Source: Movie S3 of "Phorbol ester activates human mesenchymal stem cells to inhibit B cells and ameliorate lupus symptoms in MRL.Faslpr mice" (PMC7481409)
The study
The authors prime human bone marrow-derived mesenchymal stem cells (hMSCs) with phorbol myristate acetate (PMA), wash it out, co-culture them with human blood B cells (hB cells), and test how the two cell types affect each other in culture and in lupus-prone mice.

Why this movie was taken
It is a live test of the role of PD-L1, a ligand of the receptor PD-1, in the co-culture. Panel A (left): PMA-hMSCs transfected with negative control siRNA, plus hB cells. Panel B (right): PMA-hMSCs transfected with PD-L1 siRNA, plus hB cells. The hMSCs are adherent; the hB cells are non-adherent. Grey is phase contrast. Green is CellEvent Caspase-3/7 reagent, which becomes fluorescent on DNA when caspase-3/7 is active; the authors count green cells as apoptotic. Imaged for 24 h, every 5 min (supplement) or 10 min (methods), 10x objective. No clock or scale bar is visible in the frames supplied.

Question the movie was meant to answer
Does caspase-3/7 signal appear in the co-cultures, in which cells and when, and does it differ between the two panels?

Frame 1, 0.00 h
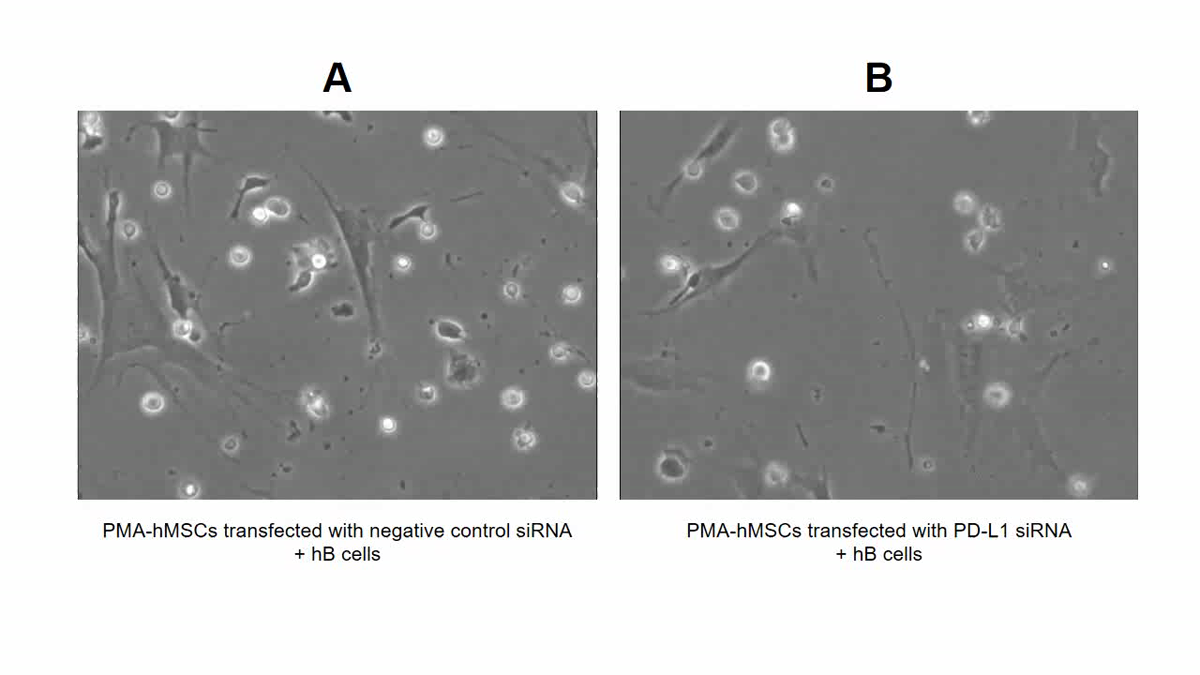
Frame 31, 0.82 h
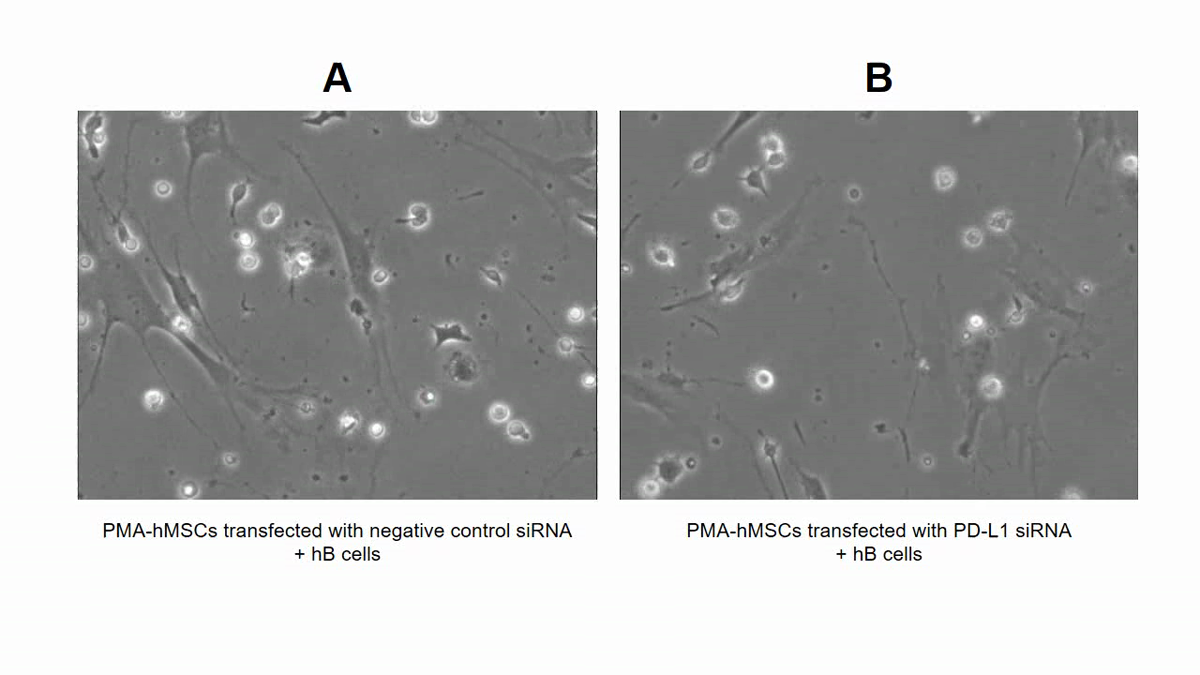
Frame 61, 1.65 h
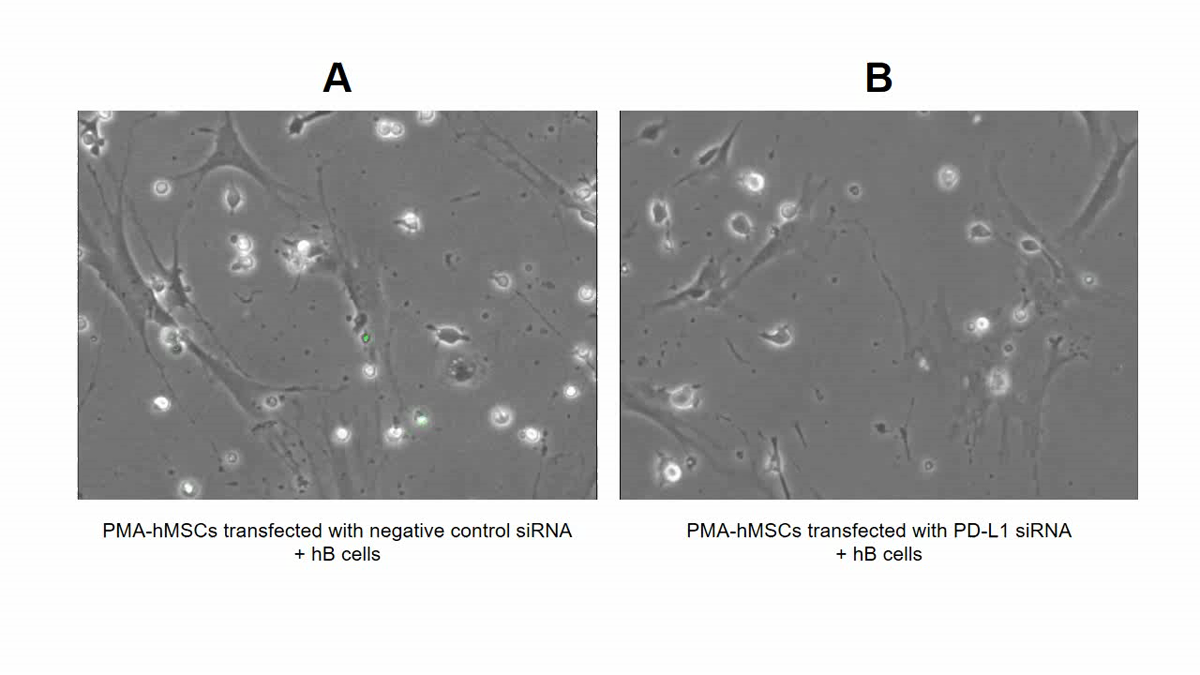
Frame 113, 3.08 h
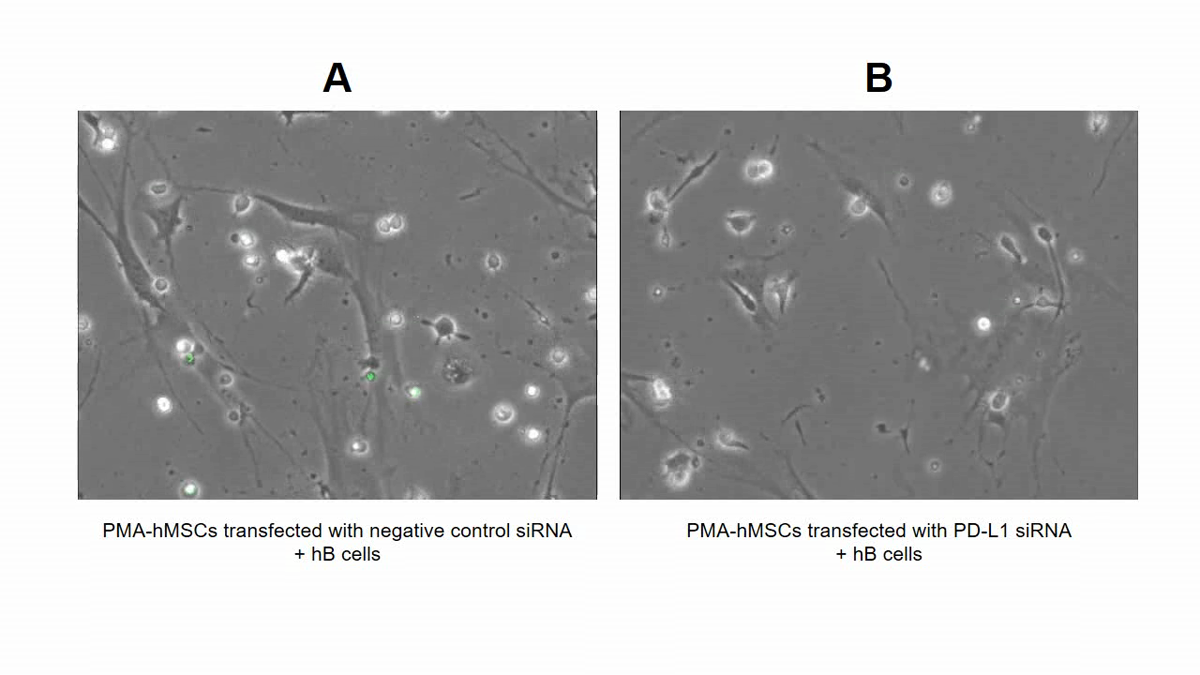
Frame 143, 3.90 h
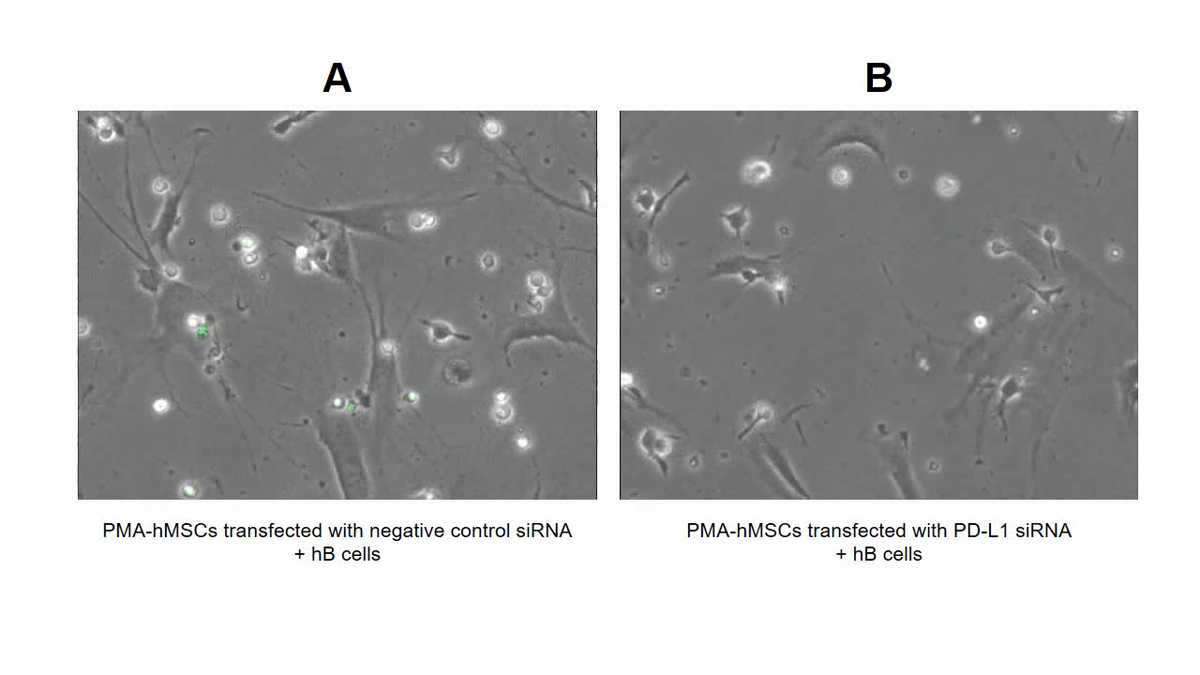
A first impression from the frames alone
One inert-looking dark body lies beside two successive deaths, then appears to become a branched motile cell that tows the second dying cell. A dark body accompanies the first small positive body from about 1.1 h until they separate near 7 h. It then stays beside a round cell for hours until that cell turns positive near 14.2 h. By about 17.8 h it seems to have elongated and branched, and the positive cell moves with it. If it is the same object throughout, it is neither debris nor dead. Inference: it could be a contaminating phagocyte, a cytotoxic lymphocyte or a small hMSC, and could be a cause of the deaths or only a collector of dying cells. The background names only two cell types.

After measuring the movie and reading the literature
Dark speck mistaken for a branched moving cell
A small dark body does sit beside two objects that turn caspase-positive, but it does not become the branched cell: a separate branched process is visible next to it before the two touch, and what the dark body really is cannot be told from this film.

What cannot be settled comes first. The film has no nuclear, viability or lineage stain, so whether the dark body is debris, a corpse or a living cell is untested, and so is any cause of death. Its stillness is weak evidence: it strays 5-11 px per 100 frames, but 6 of 19 round cells stray no more than 11 px. My tracker lost it at frames 683-699, so its later identity rests on the eye.

The companionship reported is real, for one body and two companions. A small dark body is present in frame 1 and then sits on the central hMSC's end. A ragged fragment about 20 px away turns green at 1.1 h. That fragment already looked abnormal in frame 1, when it was about 50 px from the dark body. By about 7-8 h it leaves within the outline of an hMSC. A round cell then stays 12-20 px from the body and turns green at about 13.5-14 h.

The transformation is refuted. In 14 of 14 decoded frames from 633 to 659, about nine time points, the dark body and the branched structure are separate at all three thresholds, with gaps up to 31 px. The branched structure is continuous with long hMSC processes when it first appears. At 661-665 the two lie end to end, which in sparse stills reads as one branched cell; they then part, and the green cell goes on with the compact body, not the process. This does not depend on the later tracking gap.

There is no sign that dark bodies mark out the dying cells. Three of 23 green onsets lay within 28 px of a dark blob, against 2.5 expected from non-green cells in the same frames; pooled snapshots give 20/135 and 62/481. Two of those three are the reported ones, and at those two moments few other cells lay near a blob (3% and 0%), so this pairing is locally unusual; whether it exceeds chance for this one body was not tested. Panel B has similar blobs with almost no green.

I infer, at about 65%, a remnant adhering to hMSCs. A contaminating or quiescent living cell remains possible, since purity was only 'typically >90%'.

The paper does not mention the body; Figure 5F shows it unmarked, and the supplement's text adds nothing. Gathering of corpses by adherent cells' processes is known in astrocytes. Nothing new is established: what remains is a tracking error across sparse stills around one unidentified object.

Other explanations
1. Living non-B contaminant or other quiescent cell. For: B-cell purity only 'typically >90%'; stillness overlaps that of slow round cells. Against: no clear self-propelled movement or uptake seen; the branching belonged to another object. About 20% for any living cell; about 5% that it is a killer or phagocyte.
2. Sticky debris that holds cells together, collector not cause. For: 12-20 px pairing for about 6 h. Adhesion untested; it is part of the 65% above.
3. Bystander death of the second cell after touching the first green body at about 3.8-4.3 h. Against: about a 10 h delay, 1 case, 3/23 onsets near dark blobs versus 2.5 expected. About 5%.
4. Same object throughout, transformed. Against: 14/14 frames. About 3%.
5. Compression or splice artefact. Bodies persist across hundreds of frames; near-duplicate frames look like playback resampling. About 2%.

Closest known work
PMC3312890 (opened) is nearest: astrocyte processes adhere to corpses and gather them; 21 of 26 neurons touching free corpses died. Same: adherent cells' processes beside dead material. Differs: astrocytes and neurons, engulfment shown; here hMSCs and B cells, uptake and traction not shown.
PMC6796833 (opened): L929 pseudopods touch and pull dead cells. Different cells and death mode.
PMC9537123 (opened): human marrow MSCs take up apoptotic fragments; relevant only to the first green body leaving within an hMSC outline.
PMC7481409 (source, passages read): same field, body not mentioned.
PMC4490561 (search abstract only): apoptotic bodies lacking nuclear contents; a lead, not tested.
Left as new: nothing established.

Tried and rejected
Absolute-threshold tracking lost the body; one run failed on memory. Waypoint-guided tracking is not blind and fails at 683-699. Partner green before about frame 200 is contaminated by the first green body. Draft claim that near-zero motion shows passivity: rejected after the motility control (6 of 19 round cells are as still). A speck used for drift scattered 4-5 px in range, so movements of a few px are not measurable. The dark-blob detector also picks up parts of hMSCs; the onset count includes relinked cells.

